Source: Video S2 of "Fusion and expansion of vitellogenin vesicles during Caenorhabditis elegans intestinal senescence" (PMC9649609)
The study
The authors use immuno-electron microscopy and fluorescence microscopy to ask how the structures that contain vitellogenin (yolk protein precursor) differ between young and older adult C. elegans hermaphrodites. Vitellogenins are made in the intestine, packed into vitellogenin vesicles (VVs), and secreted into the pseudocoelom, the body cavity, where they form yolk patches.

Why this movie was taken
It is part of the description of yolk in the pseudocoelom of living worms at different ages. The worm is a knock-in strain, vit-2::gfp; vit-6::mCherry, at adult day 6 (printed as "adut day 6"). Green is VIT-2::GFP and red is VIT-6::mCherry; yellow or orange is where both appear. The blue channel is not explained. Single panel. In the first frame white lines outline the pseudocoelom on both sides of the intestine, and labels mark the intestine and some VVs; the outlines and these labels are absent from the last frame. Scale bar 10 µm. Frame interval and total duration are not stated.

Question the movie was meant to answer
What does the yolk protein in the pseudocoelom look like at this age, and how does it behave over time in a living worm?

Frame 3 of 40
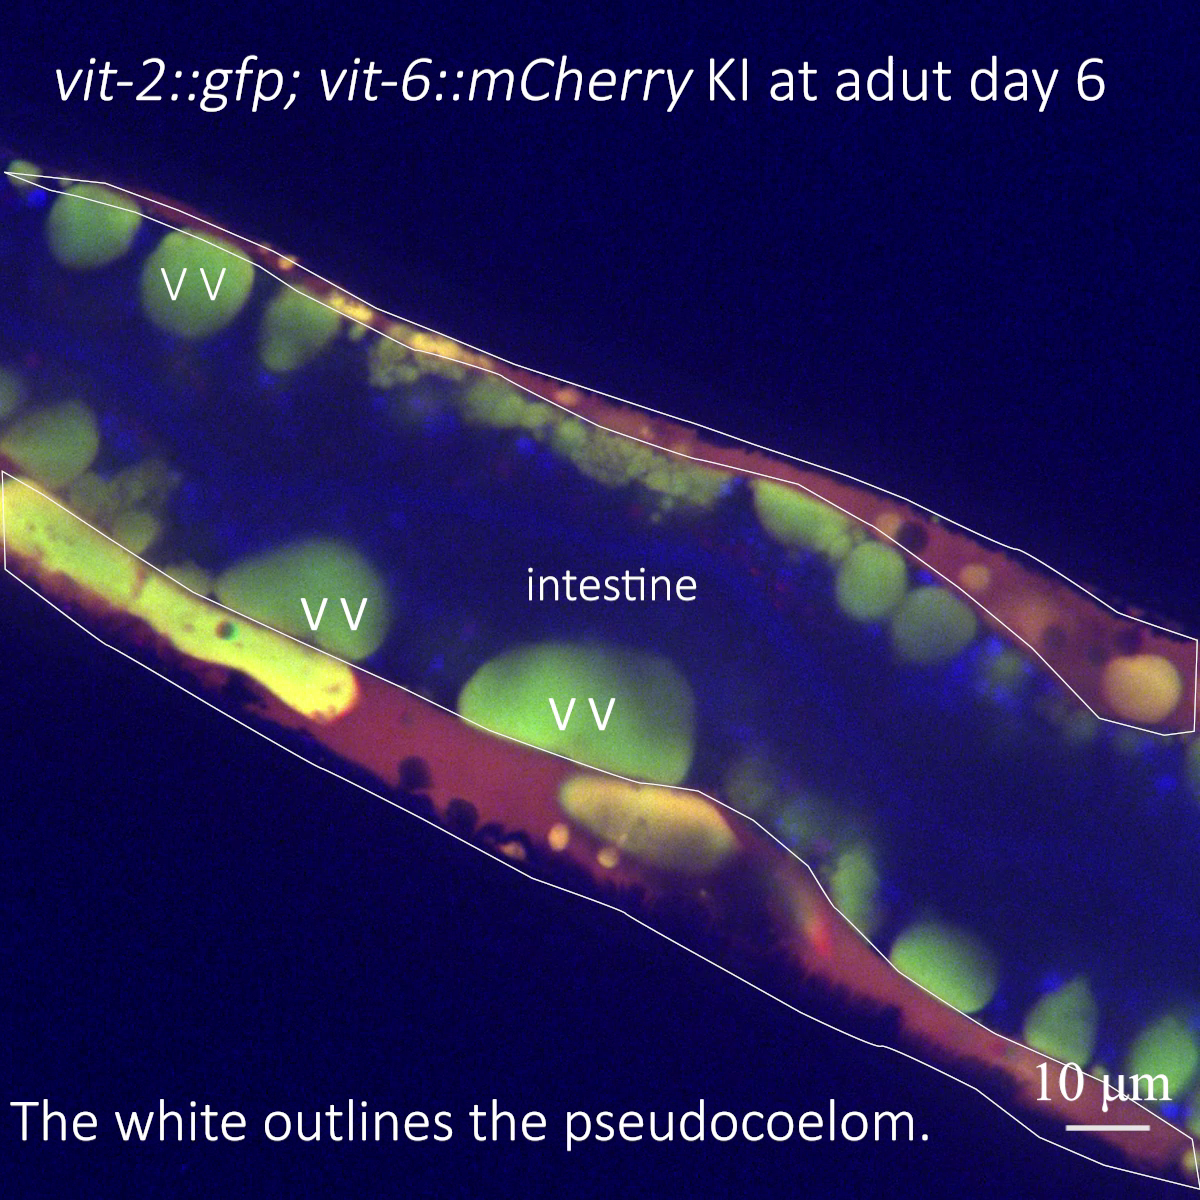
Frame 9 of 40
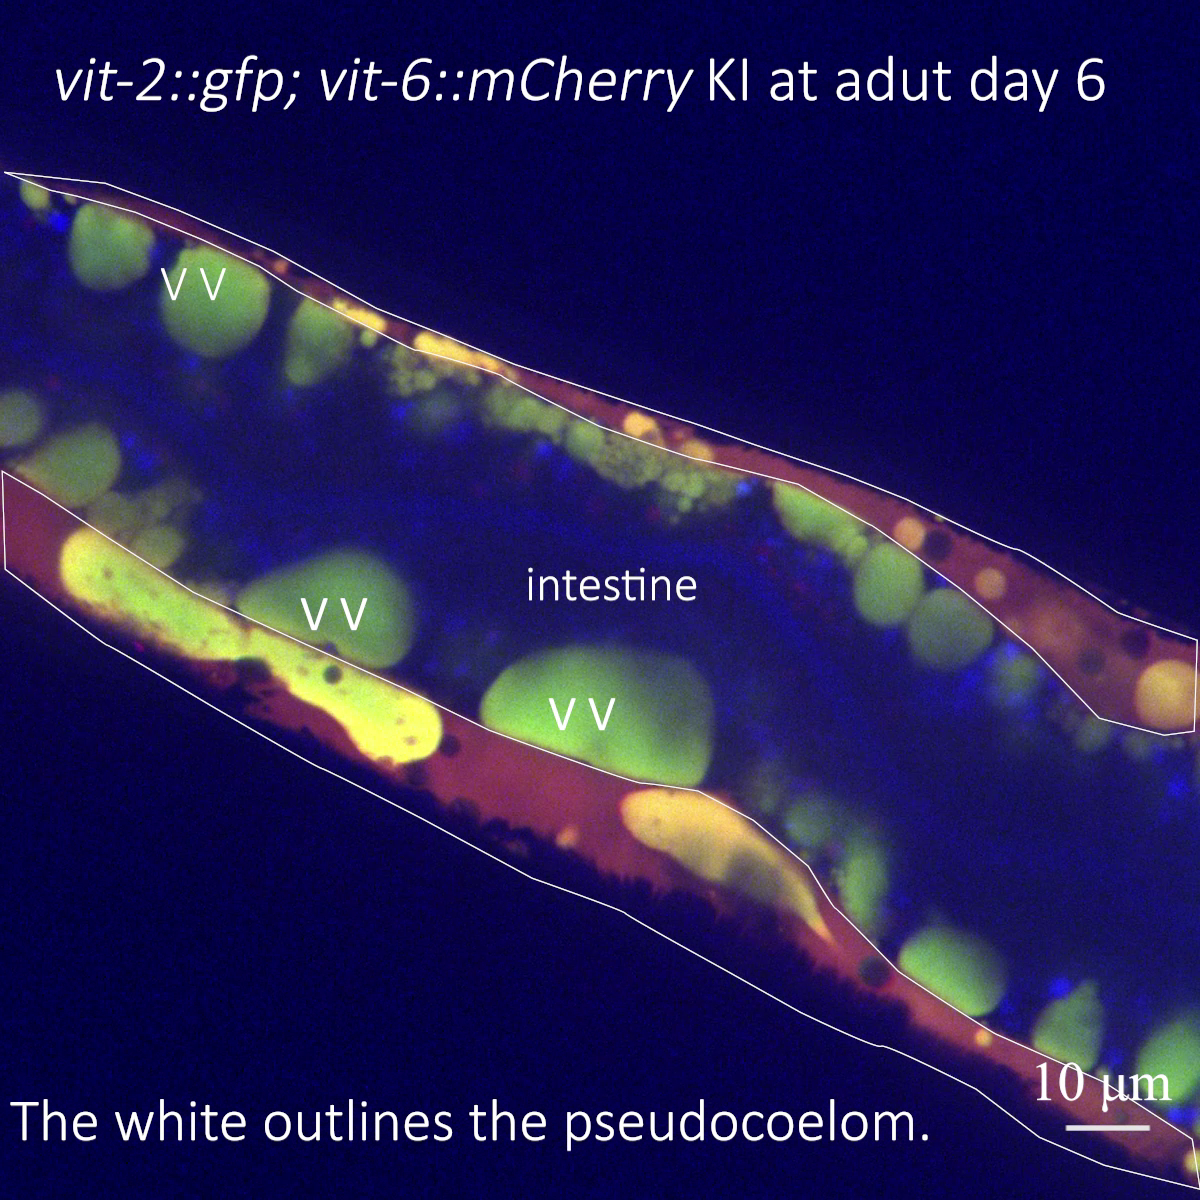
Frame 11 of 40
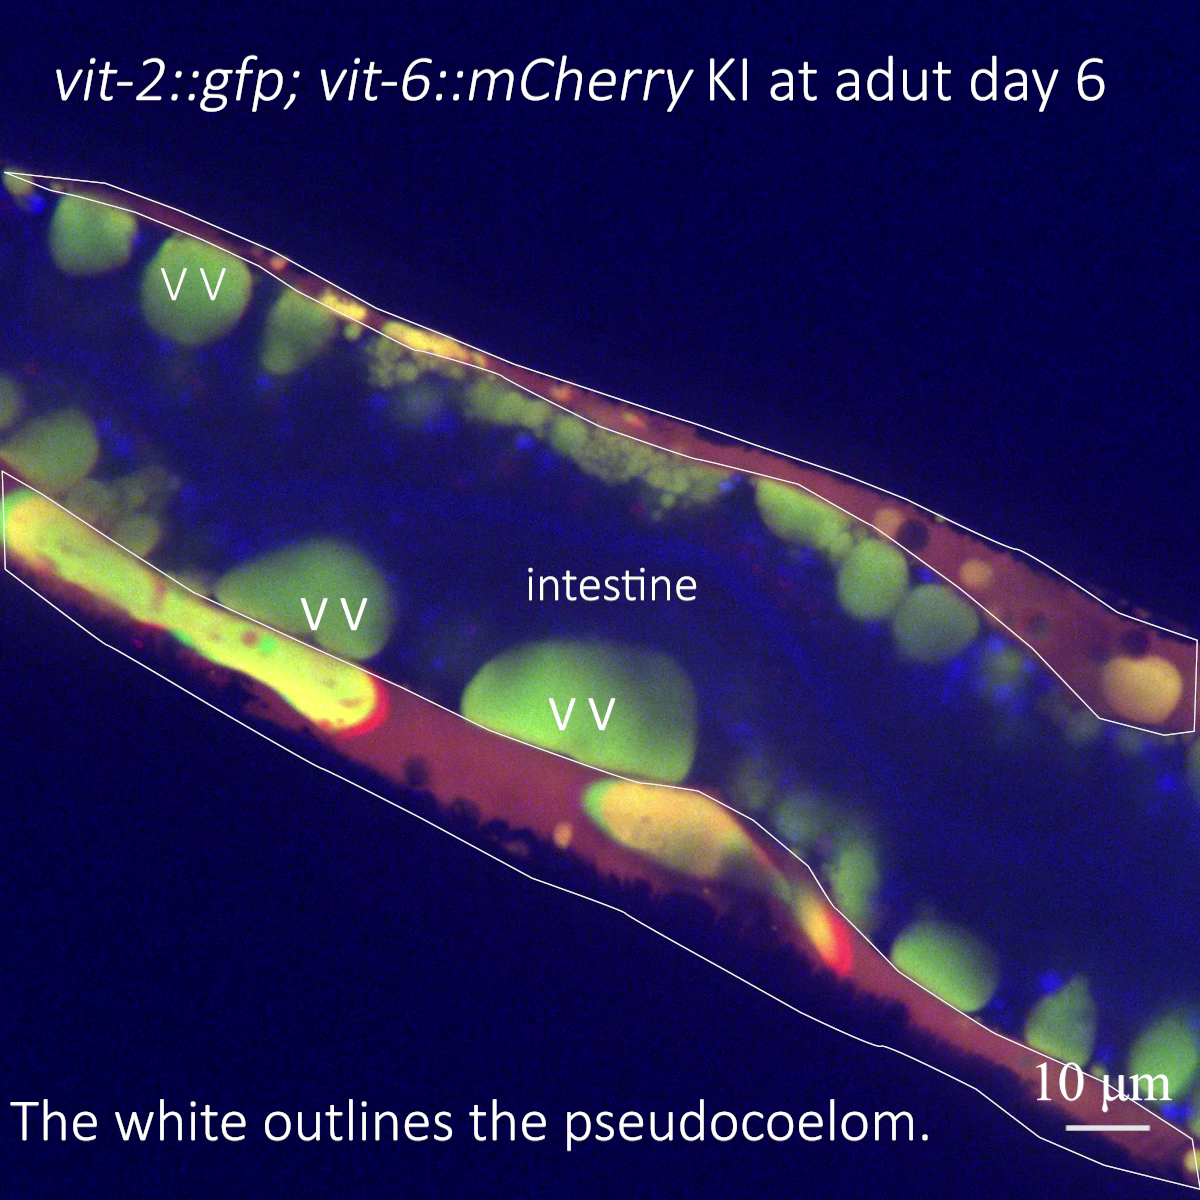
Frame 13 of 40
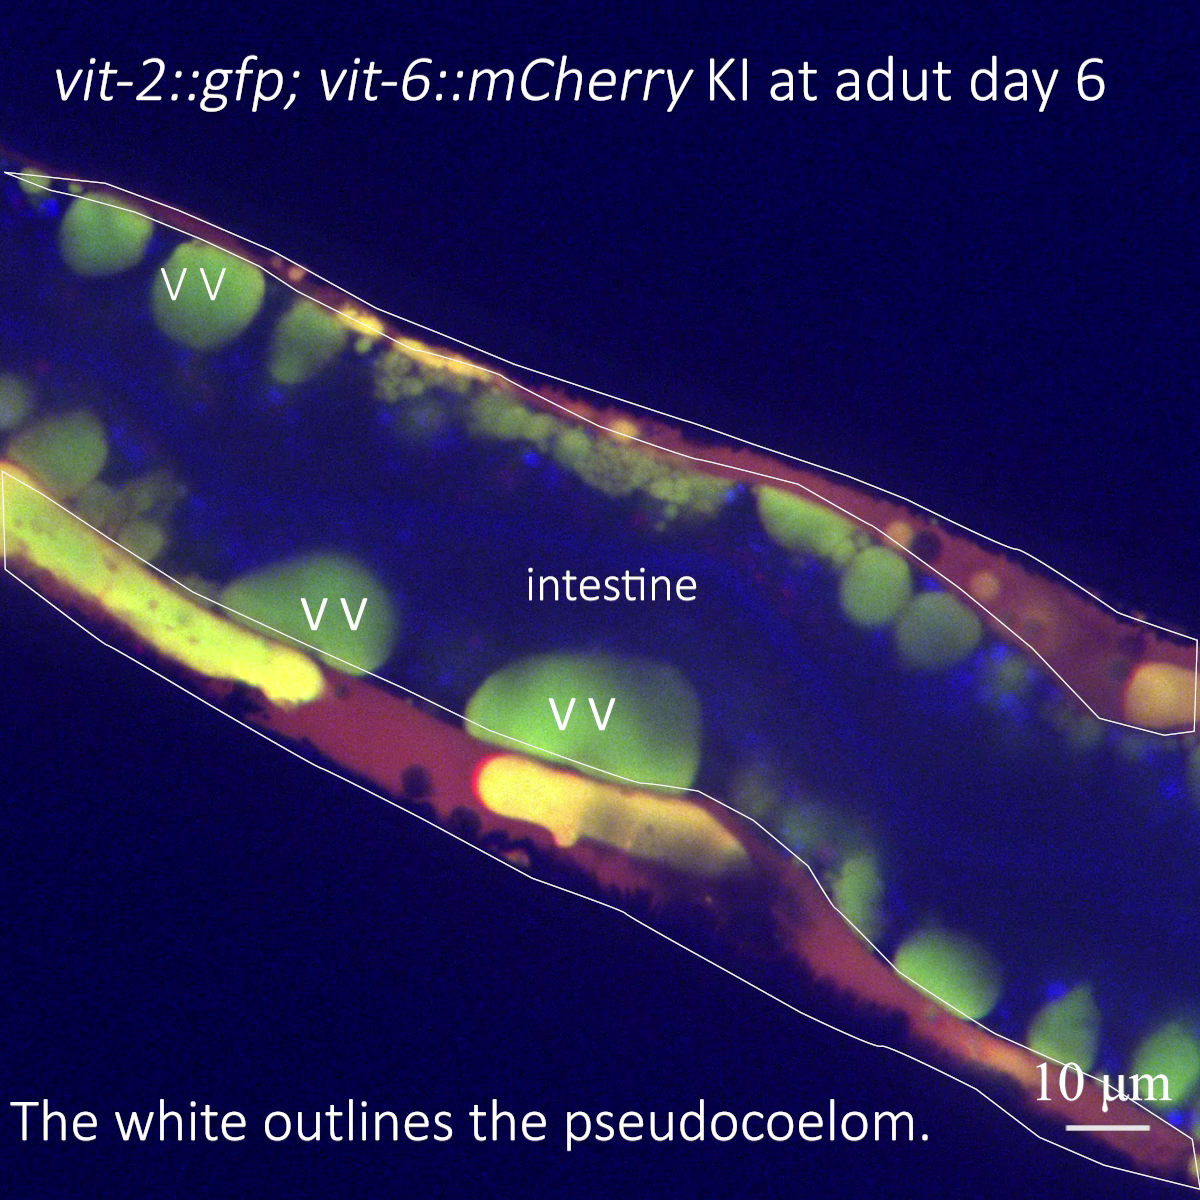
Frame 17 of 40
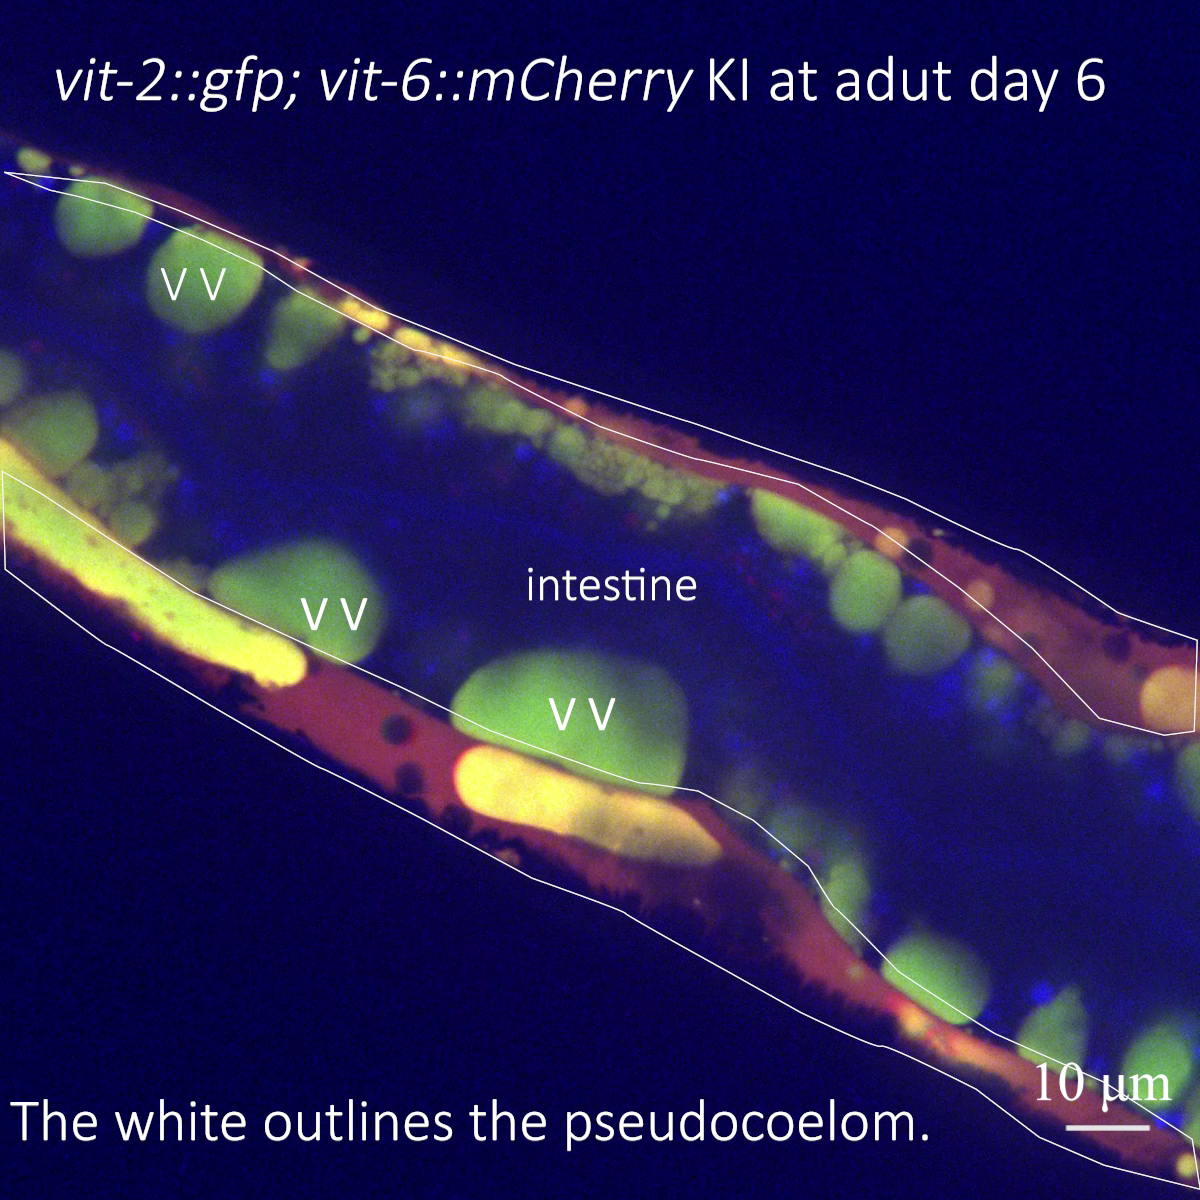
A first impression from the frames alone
A transverse seam in the large patch persists and travels with it, although small droplets seem to fuse quickly. Frames show: a thin cleft low in both proteins recurs at nearly the same distance from the dark inclusion (about 10-12 µm by eye) in frames 3, 7, 9, 11, 15-16, 19-22, 25, 27-28 and 30, and faintly in 39, while the patch slides back and forth. It fades in frames 13-14, 17-18 and 23-24. Inference: it belongs to the yolk and is not a fixed contour of the gut. Simple liquid bodies in contact should merge, and small droplets appear to do so in the same channel (frames 5-17). A lasting seam could mean two abutting patches held apart by a thin film, protein skin, lipid or membrane, or a gel-like older yolk. The patch may therefore be two bodies moving together.

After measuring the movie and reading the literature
A travelling crease in a worm's yolk patch
In one six-day-old adult worm, a large yolk mass sloshing in the body cavity carries a thin dark line that keeps its place within the yolk, but bright yolk still runs past the line, so it is more likely a partial crease or unfinished join than two separate bodies.

What cannot be tested comes first. This is one patch in one worm, in one optical plane, without a time interval. Whether the line crosses the full depth, whether protein exchanges across it, what it is made of, and how long it lasts are all open.

Old hermaphrodites fill their body cavity with yolk. Here a large patch, labelled by both yolk proteins, slides between gut and body wall, and the first reader saw a thin dark line across it.

The line is real and belongs to the yolk. The file holds 20 distinct images, each shown twice. The line is clear in 10, weak in 2 and not significant in 8. In 11 images it stays 10.9 ± 0.35 µm from the patch's dark inclusion, which travels 7.6 µm; relative to segmented gut vesicles its position varies by about 2.1 µm. In frame 11, where the patch moved between the two colour exposures, the faint red line moved with its inclusion. One poorly matched gut landmark suggested less independence (0.84 µm), but direct segmentation did not bear it out.

The idea of two separate bodies does worse. Along the brightest route across the line, yolk keeps at least full flank brightness in all five images where the patch forms a neck (1, 9, 33, 35, 39), with the inclusion still sharp. In the 12 images with the line, the route keeps 0.87-1.05 in green and 1.00-1.11 in red. Most clear-seam images do dip below green controls, and blurred light could fake a bridge, so separation by a film is not excluded. In 29, 31 and 37 the line enters from a notch on the gut side. I infer an incomplete cleft, or an unfinished join, that closes when lobes press together and opens when they are drawn apart. A row of tiny inclusions is the main alternative: the line is beaded in places, and its colour matches small dark spots. The side holding the inclusion is brighter in 12 of 12, but controls scatter as much.

Nothing measures viscosity, and without time, arrested fusion cannot be told from slow fusion. Video S1 shows fusing droplets, but in a younger worm of another strain.

The paper says older patches slosh and younger ones fuse; the text read, Figures 3, 4, 6 and S1-S3 show no such seam. Searches found no report of one. A half-joined patch is a fairly ordinary intermediate: worth a z-stack, not a claim.

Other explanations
1. Two fully separate patches with a film between them (about 12%). For: line crosses 0.61-1.0 of the eroded width in the clear images by a generous measure; small brightness step; green path dips. Against: bridge test, above all in the 5 neck images.
2. A row or sheet of small dark inclusions, or a strand carried inside the yolk (about 18%). For: beaded in 19 and 25, specks beside the neck in 33 and 39; red/green dip ratio 0.54 matches small spots in the patch, 0.59-0.60. Against: usually one line meeting an edge notch.
3. Tissue fixed to gut or wall (about 3%). Dark tissue does indent the lower edge, but checks exclude a fixed line as the whole cause.
4. Imaging artefact (about 2%). Duplicates, drawn outlines and colour lag exist; the line recurs in separate exposures, survives removal of the outline, and is not clipped.
Gel-like yolk is a possible cause under 1 or the best explanation; nothing measured bears on viscosity.

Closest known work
Nearest opened: PMC9649609, the source paper: yolk patches fuse when young and slosh when older; its Figure 3 shows partly fused vesicles with a neck, but these are intestinal and membrane-bound. Left as new: one extracellular day-6 patch with a cleft that travels with the yolk.
PMC12507027 (opened by keyword): membrane-less VIT-2 droplets aggregating inside enlarged recycling endosomes, and vesicle fusion; different compartment.
PMC6108400 (opened by keyword): lipid-rich yolk pools containing VIT-2 and VIT-6; no internal interface in passages read.
PMC8492707 (opened by keyword): yolk vented as fluid. PMC4989181 (opened by keyword): CARS imaging of pseudocoelomic yolk; no fusion dynamics.
PMC8811844 (not opened, abstract): arrested coalescence in FUS condensates; similar physical idea, different protein.

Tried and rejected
Dip colour as a test of fluid film versus lipid or membrane: inconclusive, seam and small dark spots alike. Template tracking of the second gut vesicle: poor match, replaced by segmentation. Automated patch-width profile: unreliable, mask merges with gut vesicles and outline. Images 13, 17, 23: left out of distance statistics because the tracker probably locked on other spots. Brightness step between sides: consistent in sign (12 of 12) but no larger than control scatter. Small-droplet fusion in this movie: two droplets vanish (between 5 and 7, and 11 and 13), the patch has a bulge in 13; at most one possible merger, passing out of focus not excluded. Video S1: authors' arrows mark fusion, but age, size and strain differ.

